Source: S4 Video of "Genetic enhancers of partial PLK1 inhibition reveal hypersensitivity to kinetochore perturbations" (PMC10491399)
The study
The authors use genome-wide CRISPR screens in human cells to look for genes whose loss changes how cells respond to partial chemical inhibition of the mitotic kinase PLK1, then examine selected genes by imaging. One of these is KIF18A, a kinesin-8 motor that regulates microtubule dynamics near kinetochores.

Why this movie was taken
It is the combined-treatment condition in a set of live recordings of mitosis; companion movies show control siRNA or single treatments. Human hTERT RPE-1 cells express H2B-GFP (green, chromosomes) and α-Tubulin-mRFP (magenta, microtubules). They received siRNA against KIF18A and the PLK1 inhibitor BI2536 at its IC30 for proliferation (5 nM), and were filmed 72 h after the first transfection and start of treatment. Single panel, spinning-disk confocal, 40X oil objective, one image every 5.5 min. The printed clock runs from -27.5 to 896.5 min; zero is nuclear envelope breakdown of the followed cell. Several cells are in view and none is marked; the followed cell is probably the central one. No scale bar.

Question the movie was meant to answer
How does a cell with both treatments proceed through mitosis, and with what timing?

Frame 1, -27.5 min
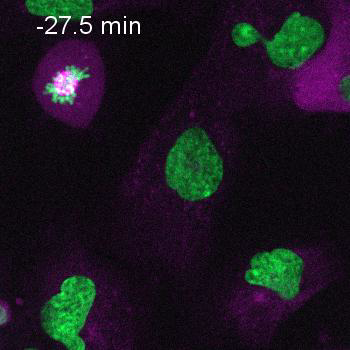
The central RPE-1 cell is still in late G2 or very early prophase: H2B-GFP fills a smooth, oval nucleus with finely textured chromatin and a sharp border, so the envelope is intact, 27.5 min before it breaks down. Its tubulin signal is faint and diffuse, and a small spot just beyond one end of the nucleus may be a centrosome.

Normally PLK1 matures and helps separate the centrosomes, supports kinetochore-microtubule attachment, and contributes to mitotic entry. KIF18A then dampens kinetochore-microtubule dynamics at plus ends, limiting chromosome oscillations so that chromosomes settle at the spindle equator. Unattached kinetochores keep the spindle checkpoint on and delay anaphase. With KIF18A depleted and PLK1 only partly inhibited, the movie tests whether the cell can build a bipolar spindle, align its chromosomes and exit, and how long that takes.

A rounded neighbour is already in mitosis, its condensed chromosome arms radiating around a compact tubulin mass. That fits a monopolar spindle, as expected when centrosomes fail to separate, though a bipolar spindle seen end-on could look similar. Several interphase nuclei are lobed, and one is joined by a thin chromatin strand to a small round body, probably reflecting earlier faulty divisions during the 72 h of treatment.

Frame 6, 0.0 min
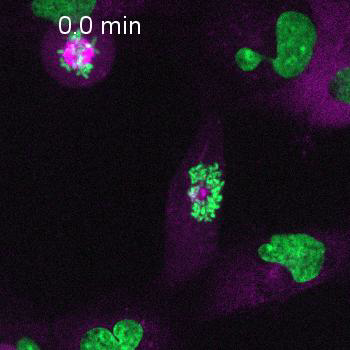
The central cell goes through prophase and loses its nuclear envelope. Its chromatin is still fine-textured at -16.5 min, is clumping by -11 min, and is resolved at 0 min into short, thick chromosomes with no smooth nuclear border. The cell also narrows, probably as its adhesions loosen, but has not yet rounded up. Mitotic entry therefore still works at this BI2536 dose.

Tubulin has gathered into a bright focus in the middle of the nuclear area, with chromosomes ringed around it and a fainter tubulin patch overlapping those on one side. Centrosomes maturing over the nuclear face would produce this. They may be poorly separated, as reduced PLK1 activity would predict, but a second pole could lie above or below this plane. This focus is faintly visible earlier, making the spot beyond the nucleus a less likely centrosome.

The mitotic neighbour shows no anaphase. Tubulin now flanks a band of its chromosomes on two sides, so a short bipolar spindle with scattered chromosomes fits better than the monopolar spindle I suggested.

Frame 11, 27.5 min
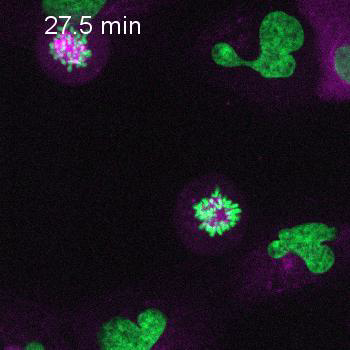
The central cell is in prometaphase, with its microtubules holding the chromosomes in a rosette. It rounds up within 5.5 min of envelope breakdown, while the chromosomes draw inward around the tubulin focus. By 22 min their arms point outward around a tubulin-filled hollow, consistent with microtubules gripping kinetochores on the inner side while arms are pushed out. At 27.5 min chromosomes occupy part of that hollow and the tubulin looks weaker and patchier, so the arrangement is shifting or tilting.

A monopolar spindle with unseparated centrosomes, as reduced PLK1 activity could cause, would look like this; so would a bipolar spindle viewed down its axis. There is no anaphase, and unattached kinetochores are probably keeping the checkpoint on.

The mitotic neighbour has not divided either, at least 55 min into mitosis, and its two tubulin masses are no longer clearly opposed. Two interphase nuclei deepen their indentations within this half hour, so lobing is partly ongoing deformation, not only the legacy of faulty divisions I suggested.

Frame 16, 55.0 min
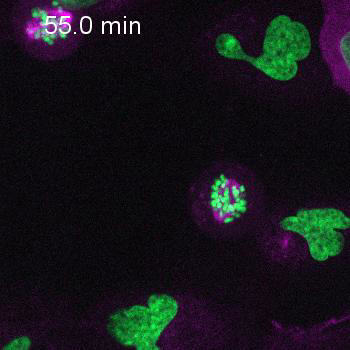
The central cell now shows a bipolar spindle, but its chromosomes do not gather into a plate. The rosette's hollow fills and breaks up by 38.5 min. From 44 min, tubulin sits at two opposite ends of the chromosome mass, and by 55 min chromosomes are strewn along much of the axis between them. The purely monopolar reading I left open is therefore unlikely now. The two ends draw steadily apart over this half hour: either the poles separated late, or a spindle first seen down its axis tilted into view; the movie cannot tell these apart.

Scattering along a bipolar spindle is what KIF18A loss would predict, since undamped plus ends let chromosomes make larger excursions. Weakened PLK1 may also be destabilising attachments. In the companion recording without either treatment, a cell has its chromosomes in a plate by 16.5 min and is in anaphase at 49.5 min. This cell is therefore only just late, but its alignment is already clearly abnormal; the checkpoint probably holds it.

The mitotic neighbour, at least 82.5 min into mitosis, again shows two opposed poles with loosely arranged chromosomes between them, so its earlier ambiguity probably reflected spindle tilting.

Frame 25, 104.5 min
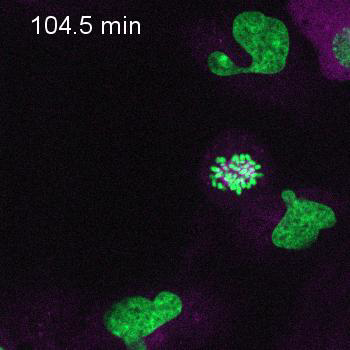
The central cell stays in prometaphase 104.5 min after envelope breakdown: its spindle remains mostly bipolar, but its chromosomes never hold a plate. At 71.5 min a smaller chromosome group sits near one pole, apart from the main mass; by 82.5 min they form one scattered population again. The split was uneven and reversed, so it was not anaphase. Chromosomes moving far along the spindle and back is what losing KIF18A's damping would produce, with weakened PLK1 perhaps making attachments less stable; kinetochores are not visible, so the two cannot be separated. The checkpoint is probably still unsatisfied.

The spindle axis also swings by well over 45° between 71.5 and 82.5 min, suggesting weak cortical anchoring. At 104.5 min tubulin lies within the chromosome mass without clear opposed poles, more likely tilting than collapse.

The mitotic neighbour leaves the field undivided. The nearby lobed nucleus becomes less indented as the tubulin focus beside its cleft fades, hinting that microtubules shape such lobes.

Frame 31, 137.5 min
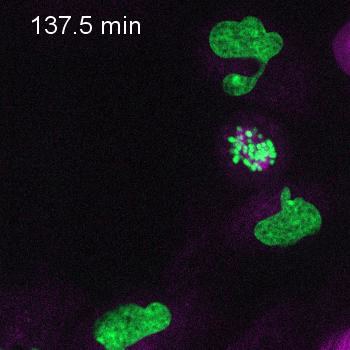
The central cell remains in prometaphase 137.5 min after envelope breakdown, its spindle still unable to hold the chromosomes in a plate. From 104.5 to 121 min its chromosomes surround interior tubulin, much as in the early rosette; by 126.5 min tubulin again marks two opposite ends, with chromosomes scattered between them. The poles return as far apart as before, which supports tilting over spindle collapse, so bipolarity is probably maintained while alignment fails. At 137.5 min more chromosomes crowd toward one pole, but without two separating sets this is not anaphase. The chromosomes are now short, compact rods, as expected when condensation continues through a long arrest; whether sister chromatids are still paired cannot be resolved.

A neighbour with strong tubulin signal enters mitosis: its chromatin condenses and a bright tubulin focus appears beside it by 115.5 min, before its chromosomes leave the field. Mitotic entry is thus not unique to the followed cell.

The lobed nucleus swings its small body around on a lengthening, thinning neck that does not break, so this interphase chromatin is pliable and probably pulled by the cytoskeleton or cell movement.

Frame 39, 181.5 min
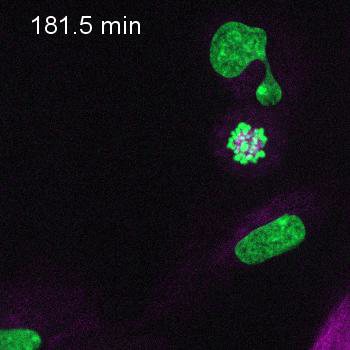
The central cell is still arrested in prometaphase three hours after envelope breakdown, about four times as long as the cell without either treatment in the companion recording takes to reach anaphase. Its spindle stays bipolar through about 170 min, with tubulin at two opposite sides and, by 170.5 min, many chromosomes in a loose band between them. The two sides draw closer by nearly half between 143 and 176 min, and by 181.5 min tubulin forms a small ring within a tighter rosette, with a scalloped outer row of chromosomes and others inside. A bipolar spindle tilting gradually toward end-on view would foreshorten in this way, although poles moving together would look similar. From end-on, a partly gathered plate and chromosomes spread along the axis look alike, so the compaction does not prove better alignment. No sister sets separate, and the checkpoint is probably still holding.

In the interphase nucleus just beyond it, a finger-like protrusion shortens and by 170.5 min is only a bright patch on the edge of a smooth rod, so it probably folded back against the nucleus. The tethered nucleus also loses lobes as its main body rounds, though its small body stays attached. Nuclear shape can therefore change within an hour, probably as cytoskeletal forces shift, whereas the chromatin tether persists.

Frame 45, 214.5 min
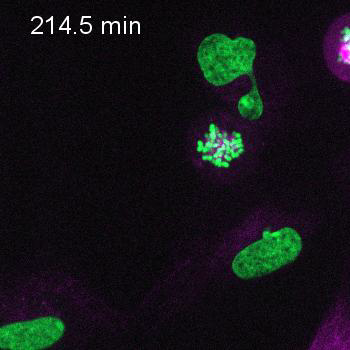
The central cell is still held in prometaphase 214.5 min after envelope breakdown, and its compact rosette does not mature into a stable plate. The chromosomes keep their ring-like arrangement around and among patchy tubulin until about 198 min, then reshuffle and spread into a looser, ragged cluster by 209-214.5 min. The spindle is therefore still moving chromosomes, but no two sister sets separate. Seen nearly end-on, it cannot show how far they stray along its axis. The chromosomes now look like many small, separate rods; after so long under spindle tension some sisters may be coming apart (cohesion fatigue), but this is a guess because pairs are not resolved.

A rounded mitotic cell with strong tubulin enters the field with chromosomes beside a bright spindle mass. It may be the neighbour that condensed near 115 min, in which case it is delayed too.

The rod-shaped nucleus raises a small knob from 203.5 min at the same bright edge, which supports a protrusion that had folded against the nucleus rather than been absorbed.

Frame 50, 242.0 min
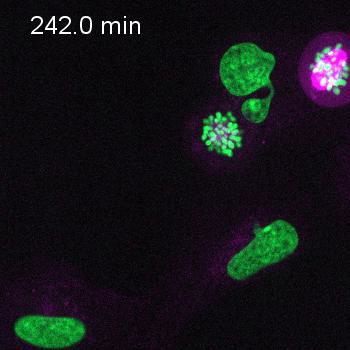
The central cell is still held in prometaphase just over four hours after envelope breakdown, and its chromosomes keep rearranging without settling. The rosette opens around a tubulin-filled centre at 225.5 min, becomes ragged again by 231 min, then tightens into a rounder cluster by 242 min. These shifts within one or two frames show that microtubules are still moving chromosomes, so the arrest is dynamic. The spindle is probably still seen nearly end-on, so the tightening is not evidence of a plate, and no sister sets separate.

The mitotic neighbour now comes far enough into view to show a similar defect: by 236.5-242 min strong tubulin masses lie at opposite ends of its spindle, with chromosomes scattered between and beside them. It too has built two poles but not aligned its chromosomes, so this failure is not peculiar to the followed cell, as expected if KIF18A loss and weakened PLK1 impair alignment more than bipolarity.

The tethered nucleus rounds further, yet its chromatin neck persists.

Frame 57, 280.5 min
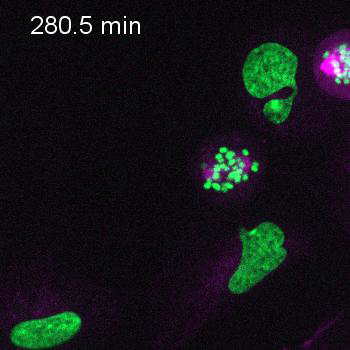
The central cell remains in prometaphase 280.5 min after envelope breakdown, and a side view of its spindle returns, showing that alignment still fails. Its round cluster loosens by 253 min as tubulin reappears at two ends; by 258.5 min two opposite poles are clear again, with chromosomes strewn between, beside and near them, and the spindle axis then turns by about 60° in the next 22 min. The tight clusters of the past hour were therefore probably end-on views rather than progress toward a plate. Bipolarity survives the long arrest, but the spindle cannot hold chromosomes at its equator, as expected if KIF18A's damping is missing and weakened PLK1 makes attachments less secure. Chromosomes near the poles probably keep the checkpoint active; no sister sets separate. Well-spaced, stubby chromosomes remain compatible with cohesion fatigue, but do not show it.

The mitotic neighbour briefly gathers its chromosomes into a broad band between two strong poles at 253 min, so its alignment looks less severely impaired than I suggested. Its spindle then turns, without anaphase in view.

The rod-shaped interphase nucleus develops a new cleft opposite its knob, so its deformation continues.

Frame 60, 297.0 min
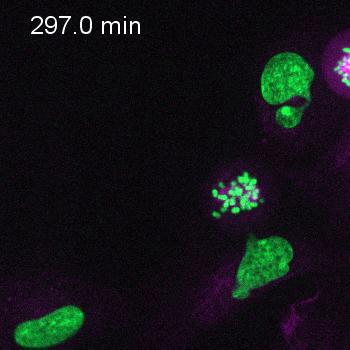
The central cell is still held in prometaphase 297 min after envelope breakdown, and its spindle keeps two poles without holding the chromosomes at an equator. The chromosomes stretch along the spindle axis by 286 min, and at 291.5 min tubulin marks both ends, with some chromosomes lying at or beyond the poles. By 297 min the population is shorter and crowds toward one side, leaving a few behind, so the spindle has tilted or chromosomes have moved along it. Neither stage shows two separating sister sets. Chromosomes at or behind poles probably lack stable attachment to both poles, which would keep the checkpoint active; weakened PLK1 could favour this, and KIF18A loss would add excessive excursions.

The mitotic neighbour's spindle keeps turning, with no anaphase in view.

The rod-shaped nucleus shortens and its far end pinches into a small knob, near faint cytoplasmic tubulin, so interphase deformation continues. The tethered nucleus keeps its neck.

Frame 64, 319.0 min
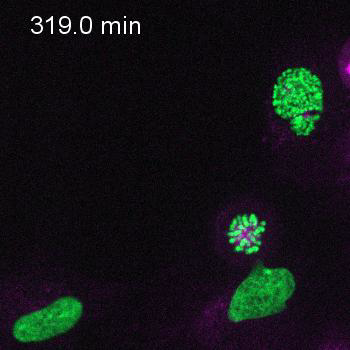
The tethered interphase cell is now entering mitosis: its chromatin is still finely textured at 308 min, turns granular by 313.5 min and has condensed into many short threads by 319 min. The small body condenses in step with the main nucleus, which suggests that both receive the same cytoplasmic CDK1 signal; whether the small body replicated its DNA fully cannot be read from this. Faint tubulin collects in the cleft between them, perhaps a centrosome maturing there. A misshapen nucleus, possibly inherited from a faulty division, has therefore not stopped this cell from cycling again.

The central cell remains in prometaphase 319 min after envelope breakdown. Its scattered chromosomes draw together within 5.5-11 min into a round rosette, and by 319 min their arms radiate from central tubulin. This has followed each earlier side view, so tilting toward end-on remains likeliest, although pole collapse would look alike. No sister sets separate.

The neighbouring interphase nucleus loses its far knob by 313.5 min, again showing that such deformations are reversible.

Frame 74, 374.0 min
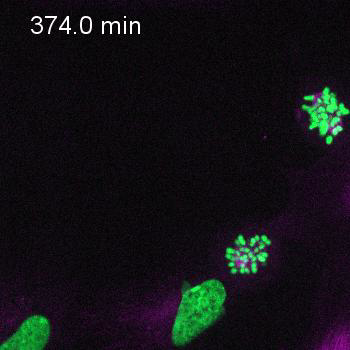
The formerly tethered cell breaks down its nuclear envelope by 330 min, and by 335.5 min its spindle has gathered the chromosomes of the main nucleus and small body into one mass. Entering mitosis thus erases the chromatin neck that had persisted for hours, as expected once no envelope separates the two. By 346.5-352 min tubulin lies at opposite sides of the mass, but chromosomes later straggle around both ends. About 45 min after breakdown this cell also has a probable bipolar spindle without a plate, repeating the followed cell's early course.

The central cell, still arrested at 374 min, swings side-on once more. Its rosette scatters by 335.5 min, and at 346.5-352 min two bright tubulin poles face each other with chromosomes strewn between, beside and beyond them, so both poles survive almost six hours of mitosis. One pole then fades from view, leaving a tubulin focus at one side at 357.5-363 min, and a looser rosette returns, as tilting out of the plane would produce. Its chromosomes look smaller and more separate than the newly mitotic cell's, which fits prolonged condensation; they are also dimmer, probably lying partly outside the focal plane, so the difference says little about cohesion. No sister sets segregate.

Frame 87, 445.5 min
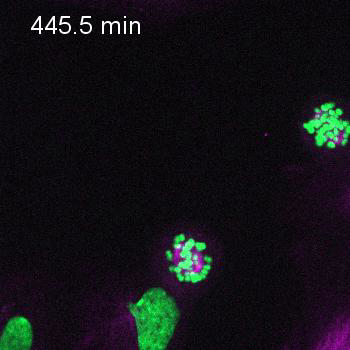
The central cell remains in mitosis 445.5 min after envelope breakdown, after a further side view of a bipolar spindle that still fails to align its chromosomes. The rosette opens by 396 min around an off-centre tubulin focus; from 407 min tubulin lies at opposite ends, with chromosomes scattered between and beyond. The two ends are farthest apart at 418 min and then draw closer by about a third, so the spindle is probably tilting again. At 445.5 min two tubulin masses flank a central column of chromosomes, but more curve around the outer sides of the poles. The chromosomes and spindle brighten sharply in this frame while interphase nuclei do not, so more of the cell has come into focus and part of the column may only now be visible. It could be a partial plate, but similar gatherings have been transient. Chromosomes behind the poles are probably not bi-oriented and would keep the checkpoint active; no sister sets separate.

The formerly tethered cell, at least 115 min past breakdown, also fails to align or divide, with tubulin again on opposite sides. Its rods have shortened to compact, stubby bodies, so continued condensation alone can explain much of the followed cell's small chromosomes, without cohesion fatigue.

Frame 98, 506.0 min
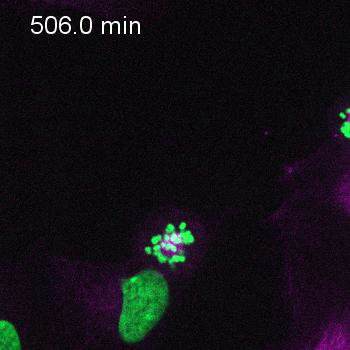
The central cell is still held in mitosis 506 min after envelope breakdown, and its partial column of chromosomes was another transient gathering. By 456.5 min the chromosomes form a round rosette again, with tubulin inside it, and by 495 min they ring a central tubulin mass. This fits the bipolar spindle turning end-on once more, though true dispersal would look alike. At 506 min the visible cluster is sparser and irregular, probably because the spindle has tilted or part of it lies outside the focal plane; no sister sets separate.

The chromosomes stay compact and discrete after more than eight hours, with no decondensation. The cell has therefore neither slipped out of mitosis nor satisfied its checkpoint, and it probably retains enough cyclin B-CDK1 activity to stay arrested.

The formerly tethered cell moves out of view, with no anaphase seen at least 176 min after breakdown. The adjacent interphase nucleus shifts and its pointed corner becomes blunter, another reversible deformation.

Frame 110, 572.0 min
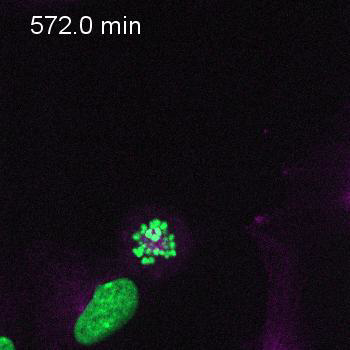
The central cell is still arrested 572 min after envelope breakdown, and its spindle keeps shuffling the chromosomes without aligning or separating them. Tubulin forms one dense mass inside the cluster until about 540 min, then becomes weaker and patchier. The chromosomes form a ragged rosette around it that loosens by 539 min, with one or two straying outward, and rounds up again by 550 min. By 572 min a small ring of chromosomes stands out within the larger cluster. No view here shows two opposed poles. A spindle held near end-on remains likely, but a single central tubulin mass is also what pole collapse would give, so that cannot be excluded. The chromosomes remain discrete, bead-like bodies, so the cell has not slipped out of mitosis; separated sisters remain possible but unproven.

The adjacent interphase nucleus draws its corner into a small point by 517-528 min, then smooths it again by 572 min, so the blunting I noted was only temporary. A neighbouring interphase cell narrows into a microtubule-rich extension, probably as its edge retracts during migration.

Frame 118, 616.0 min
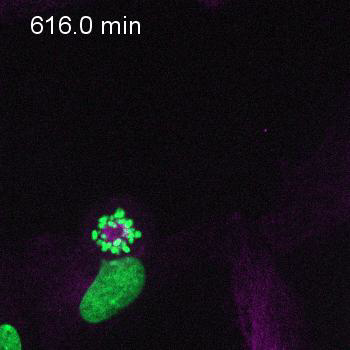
The central cell is still arrested 616 min after envelope breakdown, and its microtubules have redrawn the chromosomes into an open rosette. The loose cluster reshuffles until about 599.5 min. By 610.5 min most chromosomes ring a single central tubulin mass, and at 616 min they surround it on all sides, their stubby bodies pointing outward. The spindle therefore still positions chromosomes after ten hours, but no sister sets separate and nothing decondenses, so the checkpoint is probably still holding.

Two opposed poles have not been clear since 445.5 min, longer than in the earlier rosette phase. A bipolar spindle seen end-on still fits, but this makes pole collapse, which weakened PLK1 could favour, more plausible than before.

The mitotic cell moves closer to the adjacent interphase nucleus, whose side becomes more concave, perhaps from its own cytoskeleton. The neighbouring cell's narrow extension broadens into a brighter, fibrous microtubule array by 616 min, so it was being remodelled, not simply retracting as I suggested.

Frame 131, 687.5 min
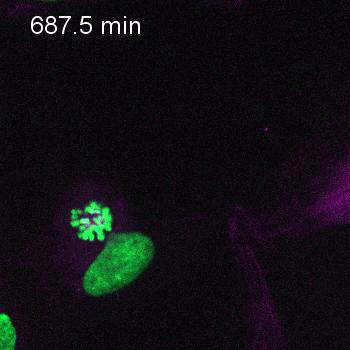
The central cell is still arrested 687.5 min after envelope breakdown, and its chromosomes have closed the open rosette without forming a plate. Through 638 min they ring a tubulin-filled centre as discrete, stubby bodies. By 654.5 min several occupy that centre, and from 665.5 min the cluster is tighter, with only patchy tubulin between them. Microtubules may have drawn chromosomes inward, or the spindle may have tilted so that the focal plane now cuts a different level. When the first rosette filled, two opposed poles appeared within minutes; here none do, so pole collapse remains possible alongside an end-on bipolar spindle. No sister sets separate and no chromatin decondenses, so the cell has neither entered anaphase nor slipped, and its checkpoint is probably still active.

The adjacent interphase nucleus becomes less concave. The neighbouring cell's broad microtubule array narrows to a thin tail from 654.5 min, so its broadening was temporary and its edge may now be retracting.

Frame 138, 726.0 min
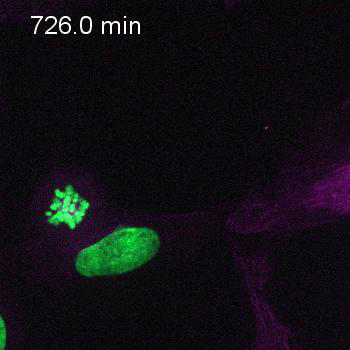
The central cell is still arrested 726 min after envelope breakdown, and its spindle keeps reshuffling the chromosomes within a cluster of nearly constant size. The small tubulin-lined gaps between them shift from frame to frame. A few chromosomes reach beyond the edge at 698.5 min, the cluster rounds up again by 709.5-715 min, and another chromosome lies apart at 726 min. Such small excursions fit chromosomes held by dynamic microtubules but not stably bi-oriented. Tubulin shows only as patches among the chromosomes, with no opposed poles, so this does not decide between an end-on bipolar spindle and pole collapse. The chromosomes stay compact and discrete and no sister sets separate, so the checkpoint is probably still holding after twelve hours.

The adjacent interphase nucleus turns and elongates, with a brief notch near one end at 715 min that is mostly smoothed by 726 min. The microtubule-rich extension I treated as one cell's now appears as two processes separated by a gap from 709.5 min, probably belonging to two cells losing contact.

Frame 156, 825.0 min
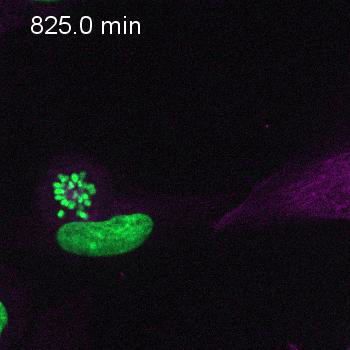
The central cell is still arrested 825 min after envelope breakdown, and its spindle now holds the chromosomes in a looser, less cohesive arrangement. One chromosome lies apart at 748-753.5 min, the cluster lengthens by 759 min, and by 792 min it is ragged with a gap on one side. By 825 min most chromosomes ring a small tubulin-filled centre again, while a few lie clearly apart, toward the adjacent nucleus. These strays suggest weak or one-sided attachments that could keep the checkpoint active; they are too few for an anaphase set.

Spindle tubulin has dropped to about a third of its level at 500 min, while tubulin in the surrounding cytoplasm barely changes and the chromosomes stay bright. Bleaching alone would dim both, so the spindle is probably losing microtubules, unless its densest parts now lie out of plane. Spindle degeneration and cohesion loss are reported in sensitive cancer lines delayed by KIF18A inhibition [PMC10907621]. No opposed poles appear, so an end-on bipolar spindle and pole collapse both remain possible. The chromosomes stay compact, so the cell has not slipped; the looser spacing fits cohesion fatigue but does not prove it.

The adjacent interphase nucleus curves into a bean whose hollow faces the approaching mitotic cell, perhaps through contact or its own cytoskeleton. One of the two microtubule-rich processes is gone by 731.5 min and the other tapers to a point by 737 min, supporting two separating cells.

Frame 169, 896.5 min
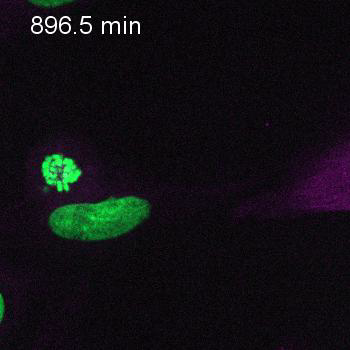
The central cell ends the recording still in mitosis, 896.5 min (nearly 15 h) after envelope breakdown, with its chromosomes now packed more tightly than at 825 min. The open ring fills by 841.5 min and tightens from 863.5 min, until chromosomes touch and their borders partly merge. Microtubules may have drawn them inward, or their surfaces may be starting to stick, which could precede mitotic exit or death; tilting could also contribute. Separate bodies remain visible, with no anaphase, smooth nuclei or fragmentation, so its fate is unknown.

One stray near the interphase nucleus is gone by 847 min, rejoined or out of plane. Another stays apart until 880 min, then fades to a faint spot, more likely leaving focus than being incorporated. Alignment therefore remains incomplete, and the checkpoint is probably still active. Spindle tubulin is too faint to show poles.

The movie's answer is thus entry and repeated bipolarity, followed by prolonged alignment failure without division. In the companion recordings a cell with the inhibitor alone is in anaphase by 44 min and a cell depleted of KIF18A alone by 93.5 min, so in these single cells the two defects together delay mitosis far more than either does alone.

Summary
Chromosome alignment requires stable attachments to both spindle poles, which PLK1 supports, and damping of kinetochore-microtubule plus ends by KIF18A. Unattached kinetochores normally keep the checkpoint on. With both functions reduced, the followed cell still condenses its chromatin and breaks down its envelope at 0 min, then rounds up within 5.5 min. Its chromosomes form a rosette around tubulin by 22 min. Two opposed poles appear from about 44 min and stay visible to 99 min, but the chromosomes scatter between them. Side views with two poles recur at about 126.5-170, 253-297, 341-352 and 407-445.5 min, each followed by a rosette. Before two of these the poles draw gradually closer in the image, as a bipolar spindle tilting end-on would do. The partial column at 445.5 min does not last. Afterwards no opposed poles are clear: the chromosomes ring tubulin at 610.5-638 min, loosen by 825 min and pack tightly by 896.5 min, while spindle tubulin dwindles. They never segregate or decondense, so the checkpoint is probably active throughout.

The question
The cell enters mitosis, becomes bipolar by about 44-55 min, fails to keep a plate and remains in mitosis for at least 896.5 min, with no anaphase. The movie answers this clearly for one cell up to the end of recording: intact nucleus at -27.5 min, breakdown at 0, scattered chromosomes at 137.5 and 297 min, and condensed, unseparated chromosomes at 572 and 896.5 min. In the companion recordings, anaphase is visible at 49.5 min with neither treatment, 44 min with the inhibitor alone and 93.5 min with KIF18A depletion alone. The combination is thus far slower than either alone, though with one cell per condition. It is not always a permanent block: another doubly treated cell, in a companion movie, separates its sisters after roughly 150 min. Three neighbours here also fail to divide while in view, but all leave it. Total duration and fate remain unknown, and a single plane shows neither checkpoint activity nor the lasting pole arrangement.

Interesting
First, the chromosomes become small, separate bodies early in the arrest and remain so at 572 min. Sisters may be coming apart through cohesion fatigue, a known outcome of long metaphase arrest [PMC3149067], or chromosome arms may be splitting at weakened centromeres, as reported in RPE1 cells with PLK1 inhibited [PMC6599003]. Confidence is low: the number of bodies in the plane does not clearly rise, and a neighbour's chromosomes become similarly compact within two hours of breakdown, so condensation may suffice. Chromosome spreads or live paired-centromere imaging during arrest would test it.

Second, opposed poles are not clear after 445.5 min, and spindle tubulin falls to about a third between 500 and 825 min while cytoplasmic tubulin barely changes. The bipolar spindle may be losing microtubules and collapsing, suggesting that the long arrest or partial PLK1 inhibition wears it down, or its poles may lie out of plane. Confidence is low to moderate. Z-stacks with a centrosome marker would decide.

Third, a neighbour's small nuclear body, still joined by a neck at 297 min, condenses in step with its main nucleus by 319 min, and their chromosomes form one mass by 335.5 min. Mitosis may therefore let a partly separated nuclear body rejoin the chromosome set. The merging is fairly certain; normal replication and re-incorporation are guesses. EdU, lamin and centromere labelling, following the daughters, would test them.

